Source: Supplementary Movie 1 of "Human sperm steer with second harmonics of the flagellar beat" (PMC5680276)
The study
The authors tether human sperm by the head to the glass of a shallow chamber (150 µm deep, 37 °C), leaving the flagellum free to beat. They record it with high-speed dark-field microscopy (500 frames per second), track its shape, and compare it with theory and computer simulations to ask how sperm steer.

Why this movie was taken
It sets a recording of one tethered sperm beside a simulated flagellum, an elastic filament held at one end, driven by active bending torques and subject to fluid drag, with parameters fitted to experimental data. The camera image is dark on a white background; red crosses are the tracked flagellum; blue is the simulation. Fading lines are previous frames, 2 ms apart. No stimulus is mentioned for this movie. Axes are in µm; the printed clock runs from 16 to 1210 ms. Playback is speeded up after the first 210 ms. The line under the clock appears to be a progress bar, not a scale bar.

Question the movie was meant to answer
How do the shape and orientation of the tethered flagellum change over time, and how closely does the simulation follow the recording?

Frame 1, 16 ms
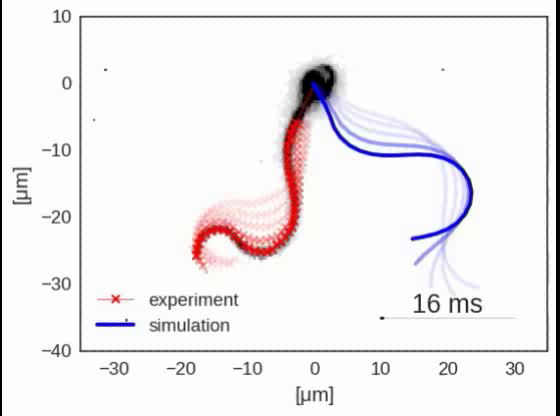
A human sperm, held by its head, is beating a flagellum that normally pushes the cell forward. Inside the flagellum runs the axoneme, nine microtubule doublets around a central pair. As known from other work, dynein motors use ATP to slide the doublets, and structural links turn sliding into bending. Motor activity coordinated along the length makes bends travel toward the tip, pushing against viscous fluid with negligible inertia. Because the head is anchored, thrust cannot carry the cell away; any left-right asymmetry in the beat should instead turn the flagellum about its anchor, making steering measurable.

The cell is already mid-beat. Its proximal flagellum is only gently curved, while the distal half carries two opposite bends in an S shape. Over the preceding few milliseconds the larger bend has moved away from the head, as expected of a wave running tipward, and the proximal part has swung sideways. Tracking begins about 6 µm from the head centre, so bending at the neck and early midpiece is poorly resolved.

The simulated filament shares the anchor but points well away from the real flagellum and has a different instantaneous shape, with one broad distal hook. Its orientation and probably its beat phase do not match here, so agreement must be judged over many beats.

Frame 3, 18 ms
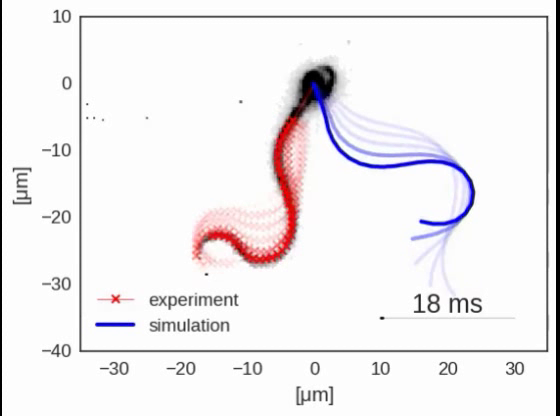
The sperm is building its next bend near the head while an older one approaches the tip. In 2 ms the proximal flagellum, about 10 µm from the head, bows outward by another 1–2 µm, turning the earlier gentle curve into a distinct bend. It curves in the same sense as the bend near the tip, with an opposite bend between them, so roughly one full wave now occupies the flagellum. Dynein on one side of the axoneme is probably driving sliding here, with the opposing side dominating in the next bend.

The middle bend advances about 1 µm farther from the head, supporting tipward propagation. The terminal hook looks shorter, consistent with its bend running off the end, though the thin tip may simply be poorly tracked.

The simulated filament also deepens its proximal bend, while its tip curls inward. It reproduces bend growth near the anchor, but still not this cell's instantaneous shape or orientation.

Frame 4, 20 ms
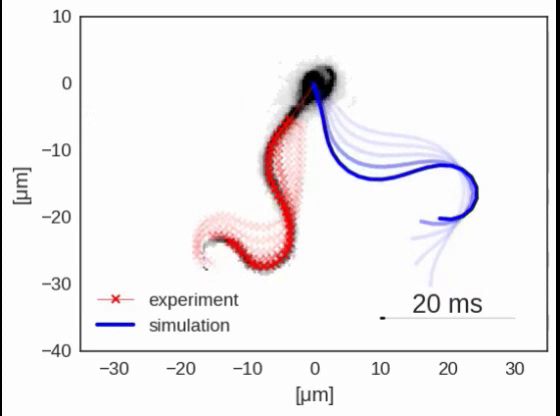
The sperm is still strengthening its new proximal bend while the wave keeps moving tipward. About 12 µm from the head, the flagellum swings outward by another 1–1.5 µm in 2 ms, several hundred µm/s. The bend's apex also shifts slightly away from the head, so the bend is growing and beginning to propagate. Dynein-driven sliding is probably still outpacing elastic and viscous resistance here. The head stays in place, so the tether must be bearing the forces generated by the beat.

The opposite middle bend pushes about 1 µm farther from the head. The tracked curve now stops short, but the camera image shows the faint tip still hooked beyond it. The earlier apparent shortening of the terminal hook is therefore weak evidence that its bend has run off the end.

The simulated filament also deepens its proximal bend and curls its tip tighter, reproducing this growth without matching the cell's orientation or instantaneous shape.

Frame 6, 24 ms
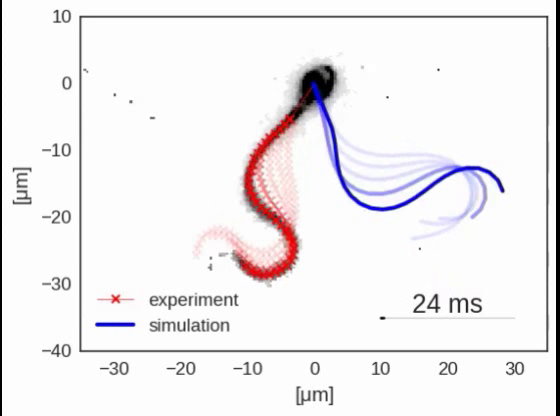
The sperm's newest bend is now clearly travelling as well as growing. In 4 ms its crest swings outward by about 3 µm and shifts a similar distance tipward, while the flagellum closest to the head becomes straighter behind it. Dynein-driven sliding is probably passing to more distal axoneme as activity on this side declines near the base, but no clear reverse bend has yet appeared there.

The opposite bend ahead of it tightens into a rounded U as it moves tipward by another 1–2 µm. Sideways sweeping of these bends is what pushes on the fluid. Beyond the U, the tip survives only as faint fragments, so the shorter tracked curve does not show whether the oldest bend has left the flagellum.

The simulated filament also carries its bend outward, but begins to curve the other way near its anchor while its tip uncurls. It reproduces bend propagation, though with a different instantaneous shape and probably a different phase.

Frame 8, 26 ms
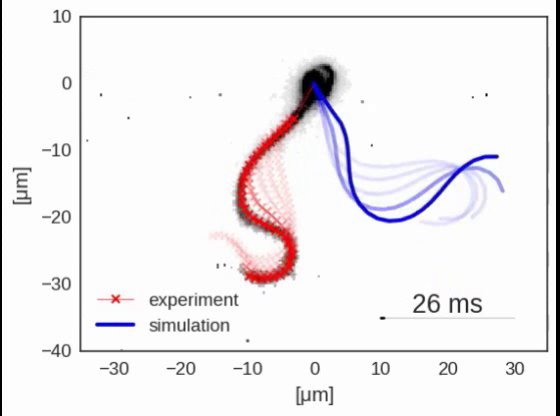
The sperm's newest bend is passing from growth mainly into propagation. Over 2 ms its crest shifts about 2–3 µm tipward but only about 1 µm farther outward, and the flagellum between head and crest stays nearly straight. Active sliding has probably moved into the next stretch of axoneme while the base is between strokes. A slight steepening beside the neck could be the start of the reverse bend, but it is within tracking error.

The stretch joining this bend to the opposite one ahead now lies more nearly crosswise to the flagellum's overall direction, so the S tightens. The leading U advances only about 1 µm, so the younger bend is closing on it. The outermost visible flagellum sweeps away from the head by up to 2 µm, though its end remains too faint to follow.

The simulated filament now has a distinct reverse bend near its anchor, a step this cell has not clearly reached, consistent with a phase difference.

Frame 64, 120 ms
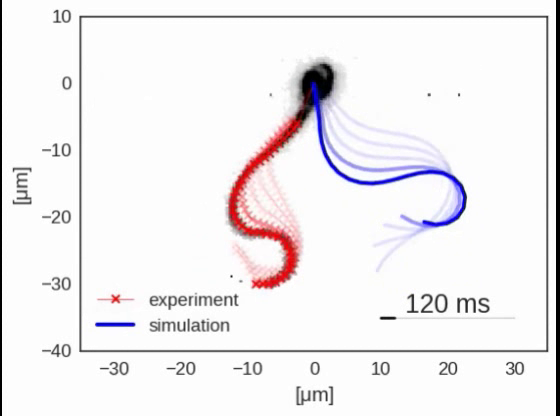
The sperm has repeated its beat faithfully while its average direction has not measurably turned. After 94 ms, three beats of about 31 ms each, the flagellum returns to almost the same S shape on the same side of the head, slightly later in the cycle. Its newest crest is only about 2 µm farther tipward and the leading U is slightly lower. ATP supply and dynein coordination are therefore probably steady. Averaged over whole beats, the flagellum's direction stays within about 2°, so left and right strokes nearly balance here, or the tether holds the head against a small imbalance.

Over the last 12 ms the new bend grew and its crest ran about 14 µm along the flagellum, roughly 1.1–1.2 mm/s. The flagellum nearest the head has now begun to swing back by up to about 1 µm, so the base is probably starting its reverse stroke, which was uncertain at 26 ms.

The simulated filament, by contrast, is already turning clockwise, by about 5° over these 94 ms. It also repeats every 33 ms, slightly more slowly than the cell, so its phase has shifted: it is back near a shape it passed just before 20 ms, with a curled distal hook.

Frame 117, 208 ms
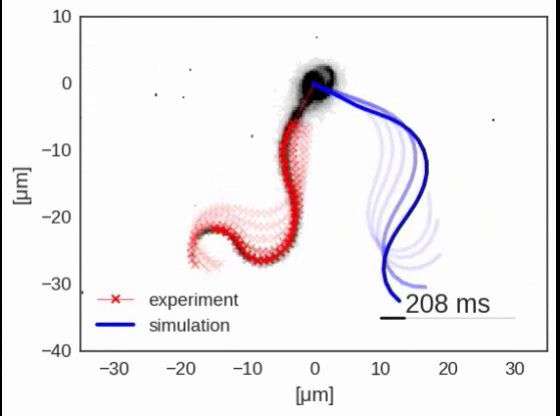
The sperm is alternating its bends: a reverse bend has formed and moved tipward, and the next bend of the original sense is starting behind it. This supports the suggestion at 120 ms that the base was starting its reverse stroke. Over the last 12 ms the reverse bend's crest travels roughly 12–15 µm tipward, much like its opposite before, so dynein-driven sliding is probably switching sides regularly.

Meanwhile the hooked tip unfolds while the visible flagellum stays about equally long until tracking shortens in the last frame. The oldest bend therefore really seems to be running off the end, which earlier notes could not establish.

The cell is back near its 18 ms phase after six beats averaging just under 32 ms. The beats since 120 ms have lengthened slightly, to 32–36 ms from about 31 ms, which could be a small slowing or ordinary variation. Averaged over whole beats, the flagellum has turned by less than about 2° since the start, so there is still no steering rotation.

The simulated filament still carries its bends outward and tipward, pointing to the other side. It has turned clockwise by about 10° since 16 ms, a steady 50° per second that the cell does not yet match.

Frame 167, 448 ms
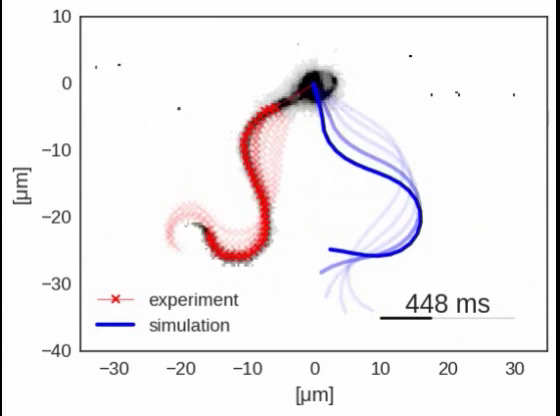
The sperm has begun to steer. After holding its direction for about the first 200 ms, its beating flagellum turns clockwise about the anchored head by 11–13°, roughly 50° per second, while the waveform stays nearly the same. The head outline turns with the flagellum, so the whole cell is pivoting on its tether instead of bending more sharply at the neck.

Each beat still carries alternating bends tipward, about seven beats of 34 ms each, so the turn builds up by under 2° per beat. Unequal left and right strokes, whose viscous forces do not cancel, probably drive it. A beat-averaged bend of about 8–10° over the tracked flagellum, up from 2–3° before 208 ms, is one visible asymmetry; uneven timing of the strokes could also contribute. Because the turn starts late, the tether may instead have loosened and freed the head to pivot.

The simulated filament has turned the same way by about 12°, at the rate it has held from the start. It thus reproduces the slow turning without the cell's delay or absolute orientation, though its fitted parameters make this less than an independent test.

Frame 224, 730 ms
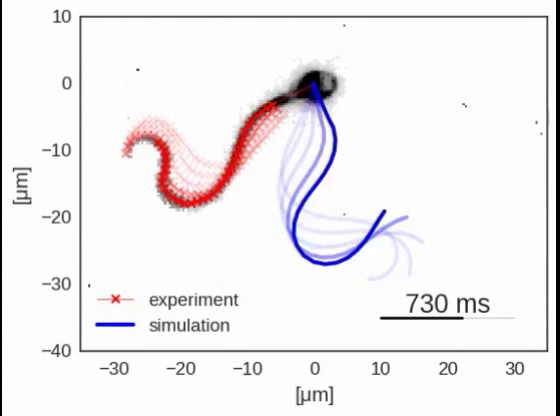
The sperm is steering the same way and faster, its whole beat pattern turning clockwise about the anchored head. Between 448 and 730 ms it turns by about 21°, or roughly 75° per second. The waveform is preserved and the turning persists, which favours a lasting asymmetry in the beat. The beat-averaged bend of the tracked flagellum has also grown, to about 15–20°, so stronger bending to one side accompanies the faster turn, though the molecular source is not shown. The head rocks in place with each beat as it turns with the flagellum, so the tether probably acts as a pivot, letting viscous torque rotate the cell.

About eight beats fill the interval, averaging 35 ms, a little longer than before. They are uneven: one beat near 660–735 ms takes about 40 ms and the next about 31 ms, a fluctuation probably arising in the motor rhythm.

The simulated filament also turns clockwise, by about 14°, but repeats every 33 ms without such variation. Here the cell turns faster than the simulation, and their phases keep drifting apart.

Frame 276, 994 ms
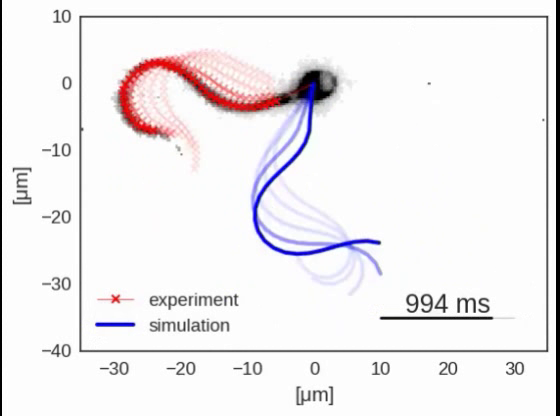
The sperm keeps steering clockwise at a fairly steady pace, a little over 2° per beat. From 730 to 994 ms its beat pattern turns about 18° around the head, or 65–70° per second, bringing the turn since 208 ms to about 50°. The head outline turns by a similar amount. The wave still forms at the base, alternates sides and runs tipward while the head only rocks and pivots in place, which favours a lasting left-right imbalance in bending over occasional tether slips. The beat-averaged bend to one side is still present, at roughly 10–15°. Its molecular source remains unseen.

Beats again average about 35 ms but vary between about 31 and 40 ms; the latest at the base, completed near 994 ms, is one of the slow ones. There is therefore no further lasting slowdown, only irregular timing, probably because dynein switching is not strictly regular.

The simulated filament turns about 13°, at its unchanging 50° per second, and repeats every 33 ms. It captures the direction and order of size of the steering, but not this cell's present speed or its beat-to-beat variation.

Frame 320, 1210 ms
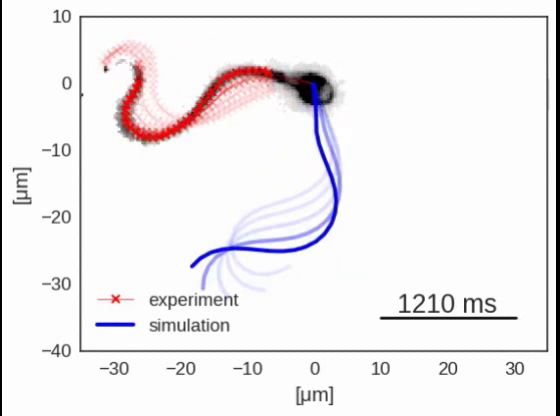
The sperm is still steering clockwise with its waveform preserved, probably more slowly than before. From 994 to 1210 ms the beat pattern turns about 10° around the head, or roughly 45° per second, bringing the total since 208 ms to about 60°. The head outline has turned by the same 60°, so the cell has pivoted as a unit. The beat-averaged bend to one side is also smaller, about 8–10°, close to its value when the turn began. As alternating bends run tipward, a small turn accumulating over many beats supports a lasting asymmetry in the beat. What creates it, such as uneven dynein activity or built-in curvature, remains unseen.

Beats average 33–34 ms here, though the last takes about 35–36 ms. The period still fluctuates from beat to beat but shows no continuing slowdown, so nothing suggests the cell is running out of energy.

The simulated filament turns about 11° and repeats every 33 ms. Since 16 ms it has turned nearly 60° in all, as much as the cell, but at a constant rate. It reproduces tipward bending and net steering well, but still points about 70° away from the cell and does not match it beat for beat.

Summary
A human sperm tethered by its head beats continuously and, after a delay, turns slowly about its anchor. As known from other work, dynein-driven sliding of axonemal doublets powers such bending, and each reverse bend needs active sliding to switch to the other side of the axoneme (PMC6249098). Each bend grows near the base, runs along the flagellum at roughly 1.1 mm/s and is followed by one of the opposite sense (16–26, 120 and 208 ms). Water drag on these sweeping bends would push a free cell forward; here the tether takes up that force.

The waveform changes little, but its direction does. Averaged over whole beats, it holds within about 2° for the first 200 ms, then turns clockwise by about 60° by 1210 ms. The rate is about 50° per second to 448 ms, 75 to 730 ms, 65–70 to 994 ms and 45 to the end. A left-right asymmetry in the beat probably drives the turn: the flagellum's beat-averaged bend to one side rises and falls roughly with the turning rate.

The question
The movie answers this partly. It clearly shows how shape and orientation change: an S-shaped wave repeats about every 34 ms (individual beats 30–42 ms) while its axis turns about 60° clockwise, nearly all after 208 ms. The simulated filament follows the general behaviour: alternating bends run tipward, it repeats every 33 ms and it turns nearly 60° overall. It does not follow the recording frame by frame. It turns at a constant 50° per second from the start, keeps perfect time, points about 70° away from the cell, and its instantaneous shapes differ (24, 120 and 1210 ms). Because its parameters were fitted, matching the total turn supports the model without identifying what causes the cell's asymmetry.

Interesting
1. Two asymmetries could steer, and the movie does not separate them. The cell's beat-averaged bend grows from 2–3° before 208 ms to 15–20° during the fastest turning, yet the simulated filament turns with only a slight bend of the opposite sense and a twice-beat-frequency curvature about 10% of the main wave. In the paper's all-simulation Movie 3, the filament given an average curvature matching experiment turns only a third as far as the one driven with a twice-frequency component. Human sperm have been reported to steer with this second harmonic (PMC6357160). Confidence is moderate that the average bend and turning rate change together, low that one causes the other; record many cells continuously at 2 ms, and compare both asymmetries with turning rate.

2. The cell pivots as a unit, and only after a delay. The head outline is still for the first 200 ms, then turns 60° clockwise with the flagellum, and the turn never reverses. The tether may have loosened, or the beat may have become asymmetric. Freely swimming human sperm roll at about 8 turns per second (PMC8249298); tethering is reported to prevent rolling (PMC6357160), which would let a one-sided beat add up to a turn. Confidence is high for the pivoting, low for the cause of the delay. Track head orientation in three dimensions and compare with a firmly clamped head.

3. The beat is irregular. Its first three cycles take about 31 ms, later ones average 34–35 ms and single beats reach about 40 ms (near 700 and 994 ms), while the simulation sampled the same way varies by under 1 ms. It does not slow steadily, which argues against failing ATP. Confidence is fairly high for the variation, low for its source; follow phase in longer recordings while varying illumination and energy substrate.

